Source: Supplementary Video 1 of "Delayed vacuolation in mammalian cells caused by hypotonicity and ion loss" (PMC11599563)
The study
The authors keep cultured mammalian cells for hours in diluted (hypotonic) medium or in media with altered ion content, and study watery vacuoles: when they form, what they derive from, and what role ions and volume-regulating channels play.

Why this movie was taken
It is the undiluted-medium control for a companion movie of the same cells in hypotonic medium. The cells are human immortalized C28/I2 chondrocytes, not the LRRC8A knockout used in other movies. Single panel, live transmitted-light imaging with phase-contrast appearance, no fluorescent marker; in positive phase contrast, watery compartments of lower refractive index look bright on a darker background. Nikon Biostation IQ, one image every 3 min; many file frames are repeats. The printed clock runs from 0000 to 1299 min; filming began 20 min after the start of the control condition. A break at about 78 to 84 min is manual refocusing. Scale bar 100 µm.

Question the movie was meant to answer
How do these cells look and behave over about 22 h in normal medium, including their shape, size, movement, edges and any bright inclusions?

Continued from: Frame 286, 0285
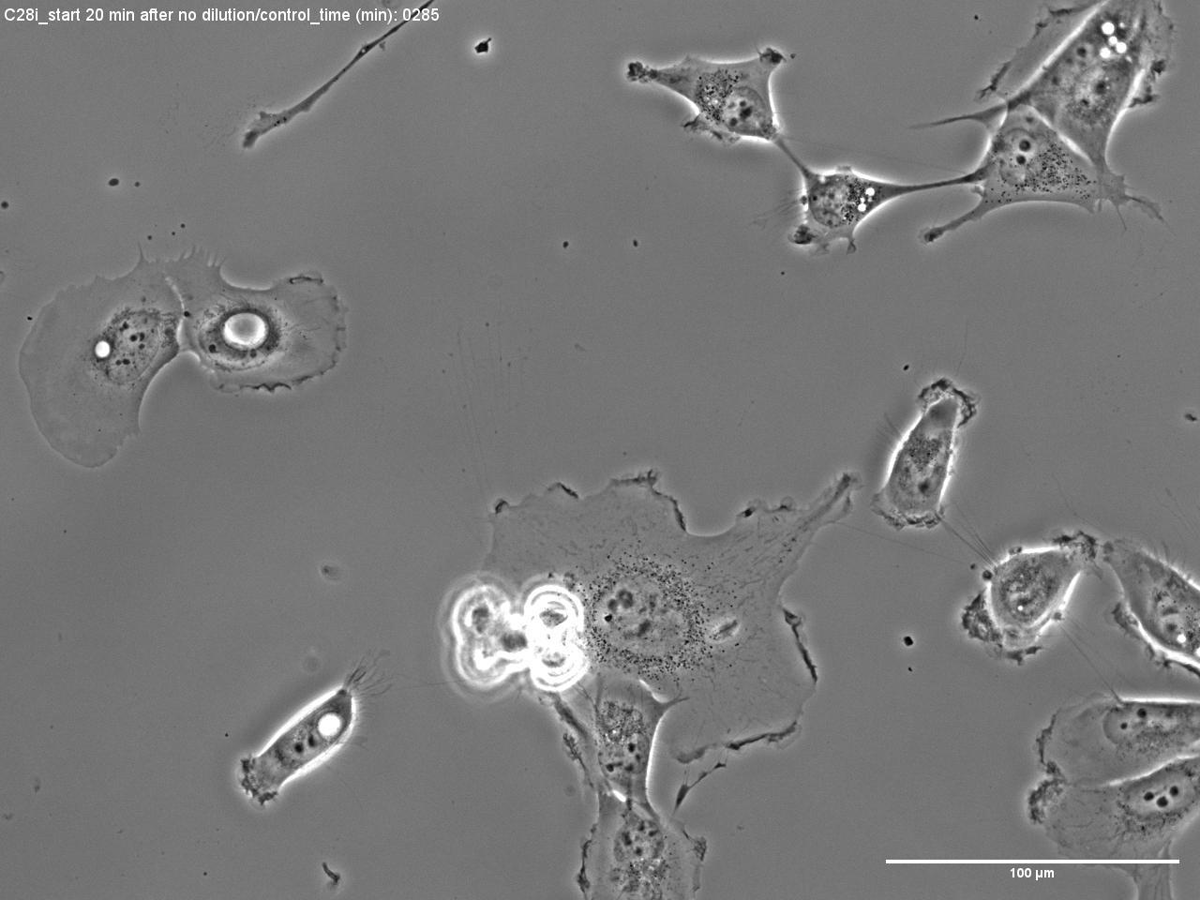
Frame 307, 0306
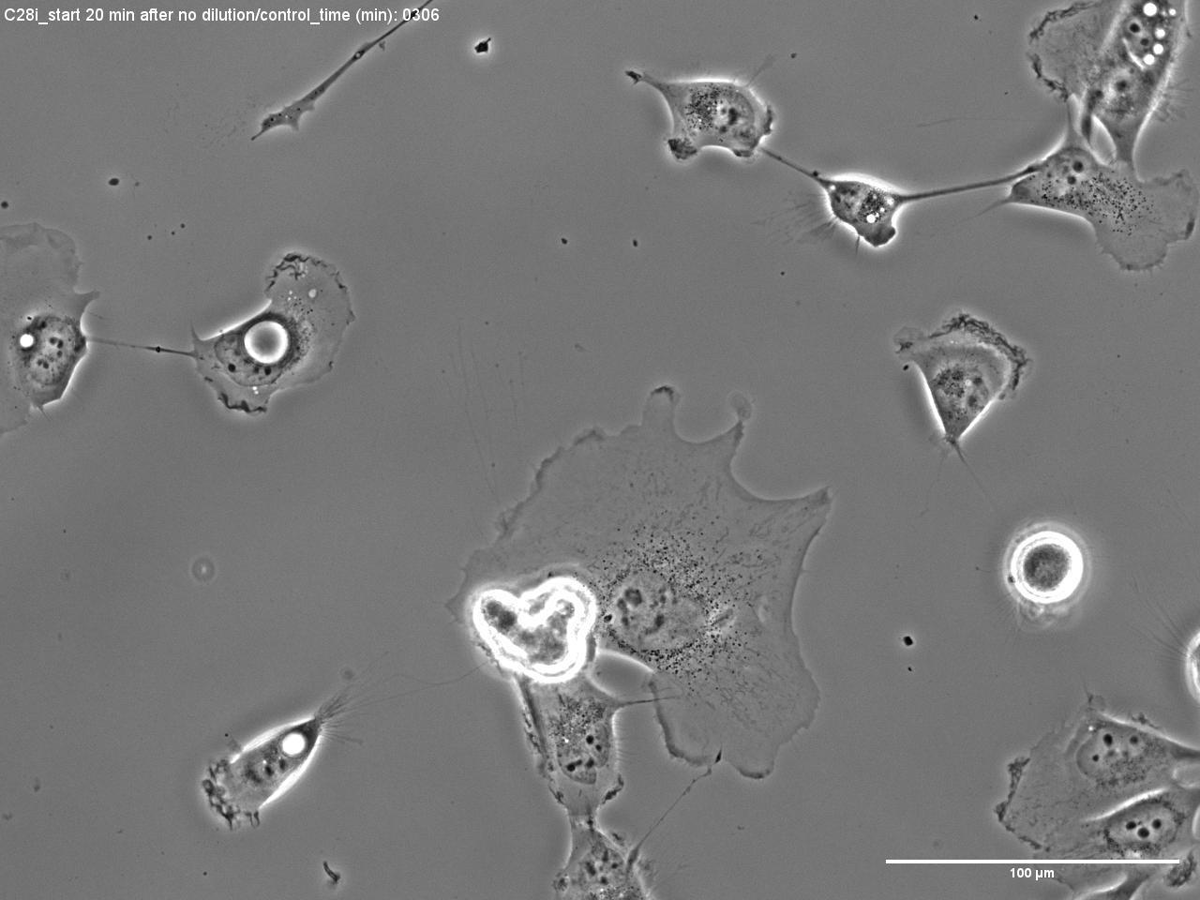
The giant-vacuole daughters crawl in opposite directions, drawing the neck between them into a thin strand by 300 min. A dark bead at their contact since about 285 min stays on the strand at 306, so it is probably the midbody, and final abscission may still be pending.

The vacuole-bearing daughter also drinks medium. Bright inclusions appear just behind its two ruffled margins at 294–297 min, round up within 3 min and shrink by 306, while the rest of the cell stays in focus. This fits macropinosomes, formed when ruffles fold over fluid and then emptied; in macrophages, sodium and chloride exit shrinks them (PMC9203271). The giant vacuole beside them does not shrink. It rounds and its outline grows from about 140 to 175–180 µm² as its host spreads, so flattening and water gain cannot be separated.

The compact ruffling cell withdraws its margins by 297 min and is a sphere by 300; its neighbor at the edge of view rounds too. Both probably enter mitosis, though detachment is not excluded.

The deeply cleaved bodies lose most visible clefts by 297–300 min and share one heart-shaped outline without spreading. Daughters may be pressing together, or a furrow may have regressed; phase halos hide which. The large flat cell advances its lamella around them. The isolated vacuole-bearing cell moves roughly 14 µm away from its retracted end, supporting polarity reversal.

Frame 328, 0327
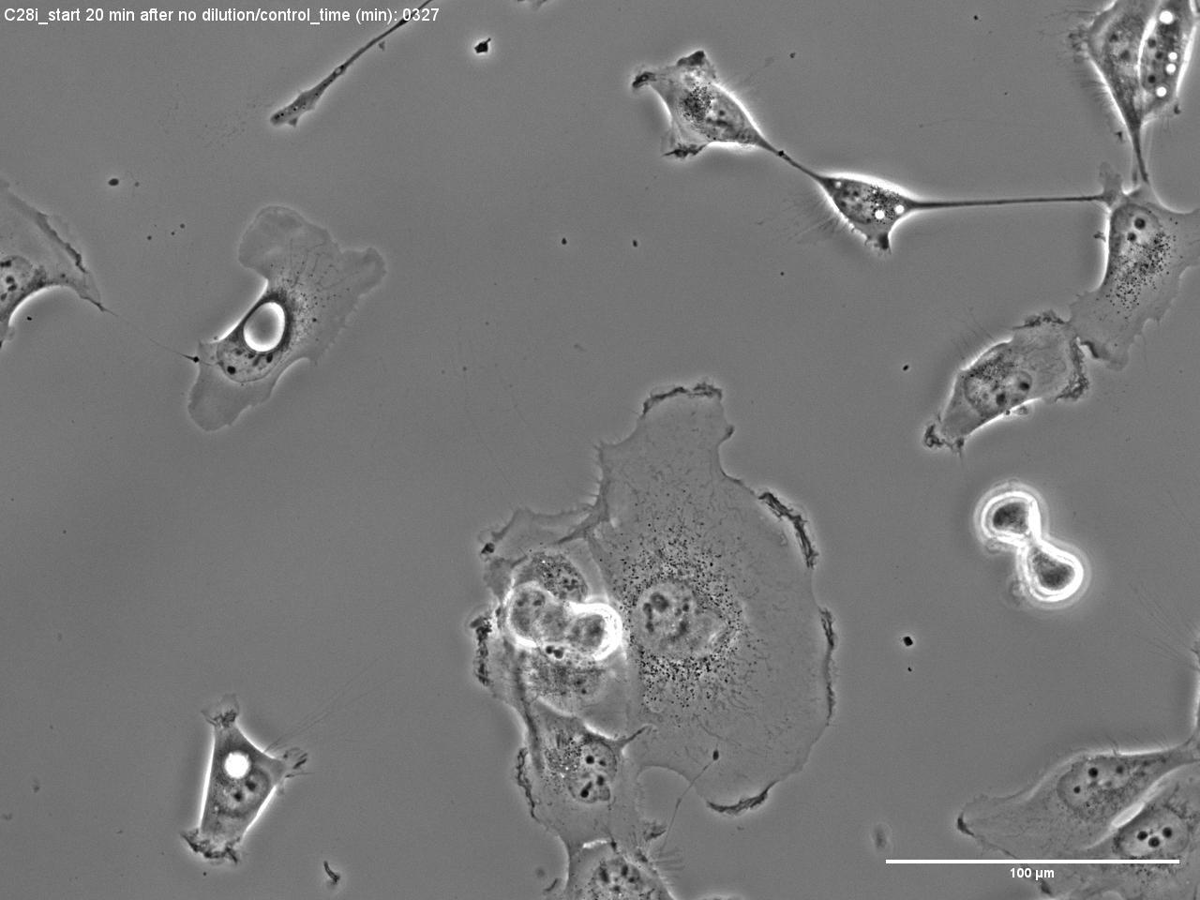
Two mitoses progress together. The former compact ruffling cell stays a sphere through 321 min, elongates and furrows by 324, and is an hourglass with a narrow neck by 327, about 27 min after rounding. That confirms mitosis, with an actomyosin ring probably closing the equator within minutes.

In the heart-shaped group, two granular bodies flatten between 315 and 321 min, while a chain of refractile bodies stays between them. Four bodies would be two daughters from each rounded cell, but the chain probably holds more than two, keeping a tripolar division of the three-lobed cell in play; overlap hides lineage. Full furrow regression looks unlikely. The large flat cell withdraws its margin above them and fills its concave opposite edge with ruffled lamella.

The bead between the giant-vacuole daughters shifts to the giant-vacuole daughter's margin as the strand thins, fitting a midbody drawn to one side; abscission remains unproven. The macropinosome-like inclusions in that daughter are gone by about 318 min, while the giant vacuole persists, becoming oval again as its host spreads. The isolated vacuole-bearing cell becomes three-cornered, so its reversed polarity was not sustained.

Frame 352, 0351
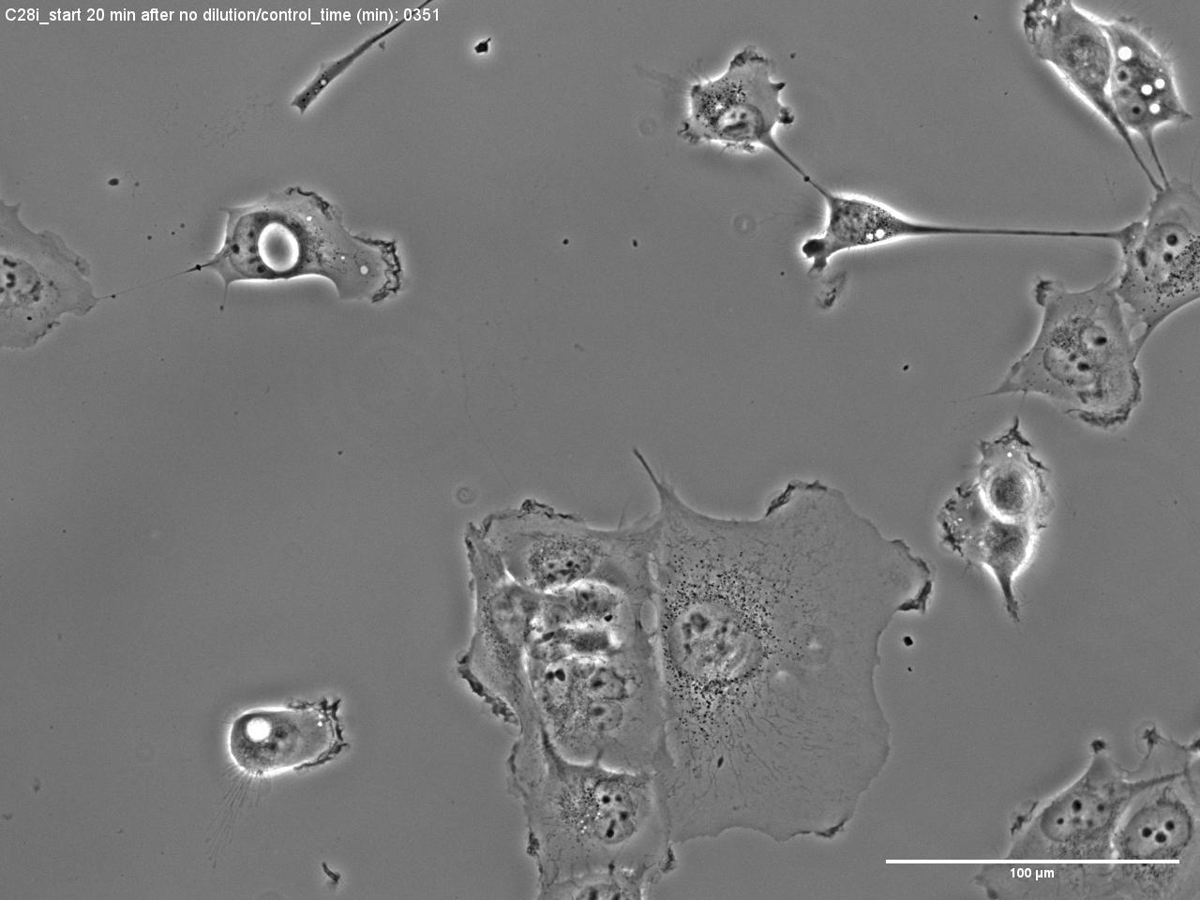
The newly cleaved mitotic pair returns to adhesion within about 15 min of furrowing. Its daughters first bend and bulge at their outer ends (330–336 min), probably because the polar cortex is weak while contractility persists. One bulge lingers at 339, spiky ruffles follow by 342, and by 351 both daughters spread lamellae while still touching.

The heart-shaped group resolves into five bodies by 330–336 min: two flattened ones above and beside, two refractile ones in the middle and a broad one below. They tighten into a stack as the middle pair flattens after 339. Two rounded cells yielding five bodies supports a tripolar division, most likely of the broad cell that was three-lobed at 282. By 345 the lowest body also shows at least two nuclear profiles, so a furrow may have failed there, though overlap is not excluded. The large flat cell loses its upper protrusion, and its body and nucleus shift about 16 µm away from the stack.

The former upper partner drops its tail between 330 and 336, then respreads. The isolated vacuole-bearing cell likewise frees its long end by 348, taking up a new polarity. The giant-vacuole daughter also repolarizes, away from its sister; a thin strand still links them. Its vacuole deforms without clear growth.

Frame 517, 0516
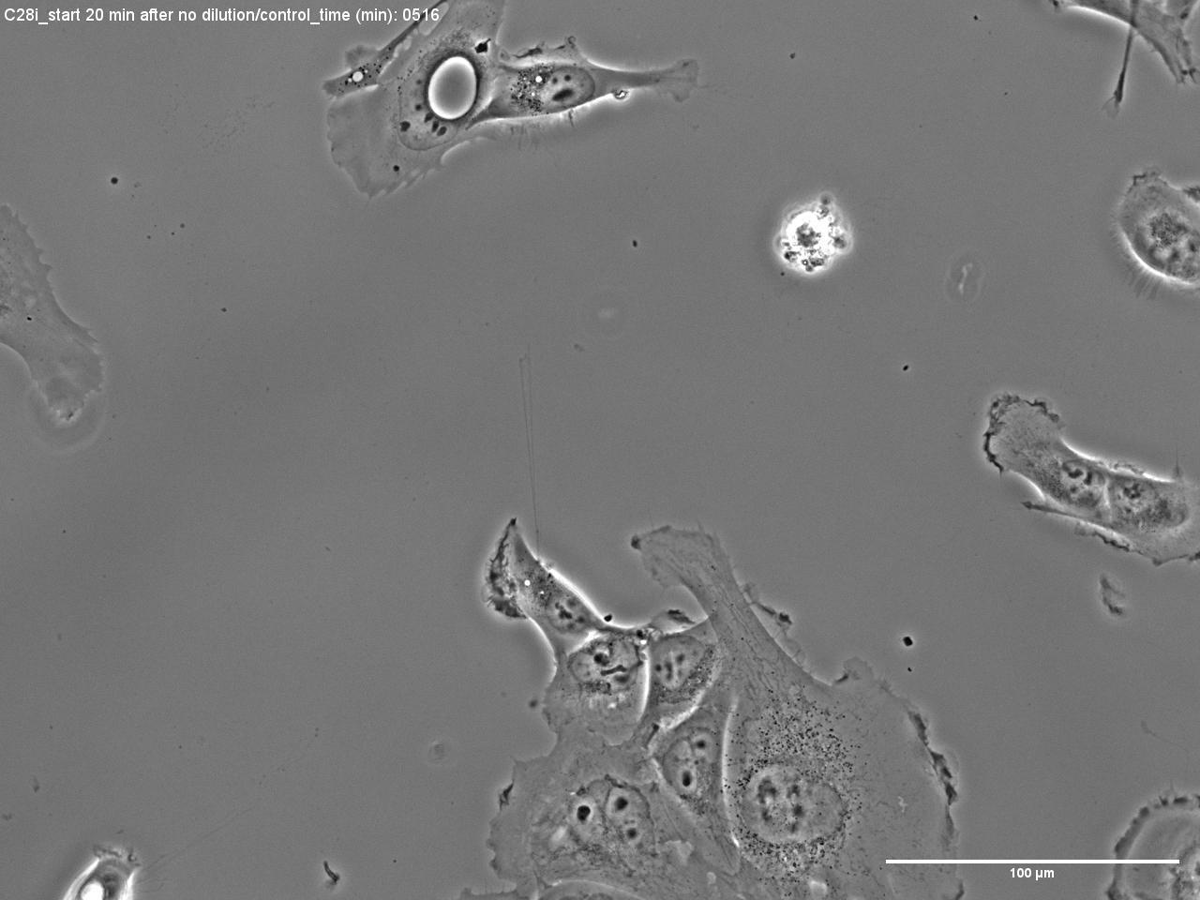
One cell in normal medium is probably dying. It is the vacuole-rich daughter of the first division, strung between neighbors until its long tether fails between 396 and 405 min. It is compact and refractile by 438 and a sphere by 462, then blebs over its whole surface from 474, with no furrow after at least 54 min. That favors death by apoptosis or detachment over mitosis, though a prolonged mitosis is not excluded.

The giant vacuole reaches roughly 16 × 23 µm at 519 min as its host spreads against another cell; water gain or flattening could explain this. A bright inclusion a few micrometers wide appears behind the host's ruffled front at 384 min and shrinks by 387, another probable macropinosome. A very fine strand toward the sister can still be traced to about 390 min.

The stack spreads into five adherent cells by about 396 min, strengthening the case that three daughters came from one mother. The broad lowest cell appears to share at least two apposed nuclei, and a middle cell has a misshapen, lobed nucleus, as uneven chromosome segregation could produce. The uppermost cell stretches out, then recoils after 489, leaving long retraction fibers. The large flat cell's nucleus advances about 60 µm behind its ruffled front. No general swelling appears.

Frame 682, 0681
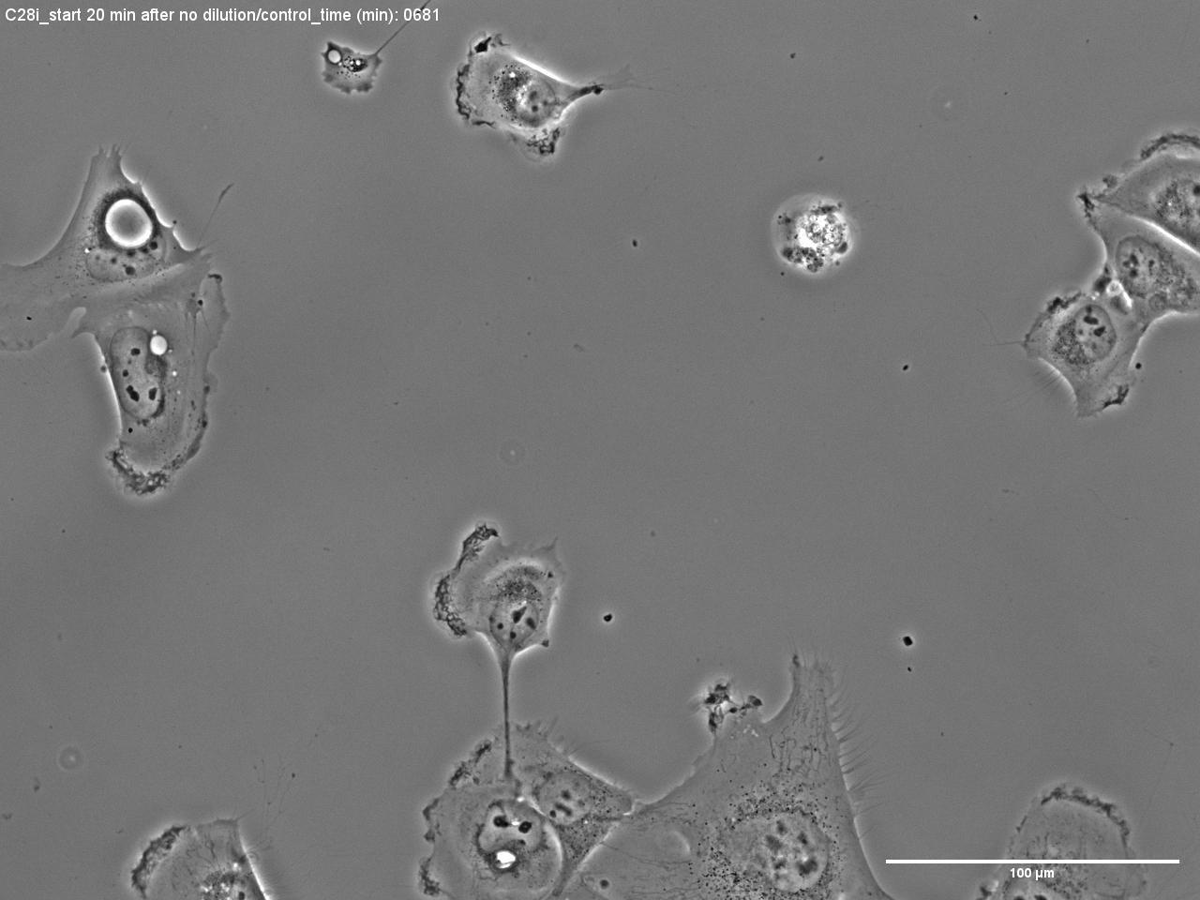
A new vacuole forms in undiluted medium. In the cell with the lobed nucleus, a bright speck appears beside the nucleus at about 549 min, next to the contact with its neighbor. It grows from about 2 µm across at 555 to 3.5 at 630 and 5 by 675, rounding as it does, with dark material inside. A fluid-filled endocytic compartment holding an ingested particle would look like this; its membrane source is not visible.

The rounded, blebbed cell is now very probably dead. It stays undivided, ragged and in place for more than three further hours, and by 681 min a smooth pale rim encloses its granular contents, perhaps membrane lifting away as integrity fails. A prolonged mitosis has become unlikely.

The giant-vacuole cell parts from its neighbor, crawls about 120 µm and overlaps a newcomer that also carries a vacuole. Its own vacuole alternates between oval and round and ends near 17 µm across, so the enlargement I noted at 516 did not last; reversible flattening explains it better than steady water gain.

The apposed pair pivots around its contact without separating, then joins a third cell. The large flat cell first spreads, then narrows, leaving retraction fibers; the uppermost stack cell crawls off on a thin tail. Spread cells still show no general swelling.

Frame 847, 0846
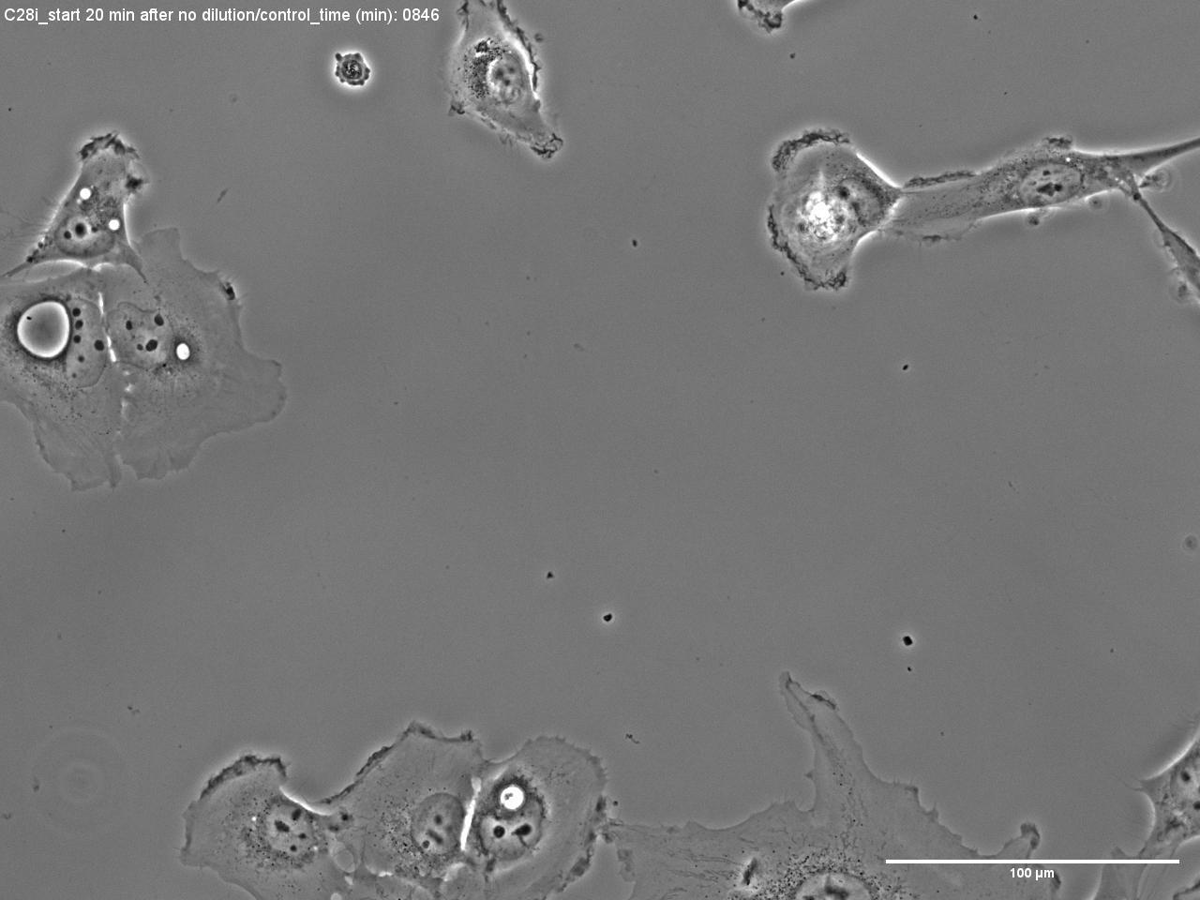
A living cell reaches the dead one and appears to be taking up or covering its remains. The leading cell of the neighboring group stretches toward the corpse after 765 min, touches it at about 804, and overlaps it with its ruffled front by 819. By 846 its margin surrounds the granular debris, which sits beside the nucleus while a neighbor follows behind. Non-professional phagocytes can clear corpses by actin-driven engulfment after recognizing exposed phosphatidylserine; here, crawling over or under the body could look the same.

The new vacuole in the cell with the lobed nucleus keeps enlarging, from about 5 µm to nearly 8 µm across, and becomes a smooth sphere with a dark particle still inside. Its steady rounding points to continued fluid gain, by inflow or fusion of smaller vesicles, in normal medium.

The uppermost stack cell sheds its tail by 708, contracts to a compact ruffling form by 765, then respreads undivided and joins the lower group. A small tethered body near the top edge loses its tether by 708 and shrinks to about 12 µm, perhaps an anucleate fragment or dying cell.

The giant-vacuole cell and its partner flatten along a straight contact, with another vacuolated cell against them. The giant vacuole changes shape without clear net growth, and spread cells show no general swelling.

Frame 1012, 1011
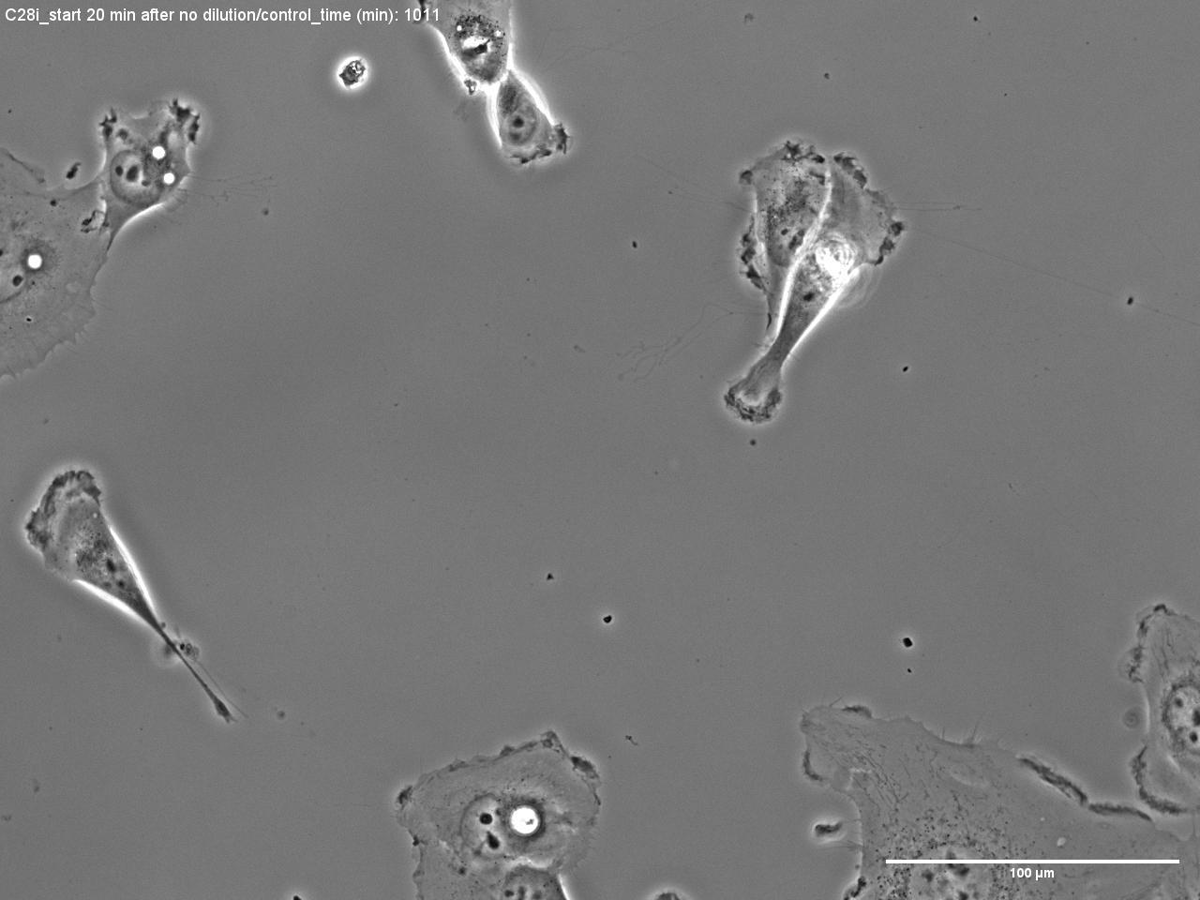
The living cell now carries the dead cell's remains with it, which strengthens the case for engulfment or firm attachment over a chance crossing. The granular debris stays beside the host's nucleus as the cell crawls about 65 µm toward the neighbor above by 927 min, then travels back a similar distance by 1011. From about 900, however, it bulges at the host's margin inside a bright halo, so uptake may be incomplete, or the corpse may be stuck to the surface. Its follower stretches to roughly 135 µm by 984, then recoils between 990 and 996 to lie beside it, leaving fine fibers.

In the lower group, the leftmost cell breaks away by 927 and migrates with a ruffled front, its tail lengthening after 957, probably because rear adhesions release more slowly than the front advances. The large flat cell fills its narrow arm into a broad lamella.

The new vacuole in the cell with the lobed nucleus slows its growth, reaching about 9 µm across near 1000 min. The giant vacuole leaves view by 957 without clear growth. Smaller vacuoles persist, and there is no general swelling.

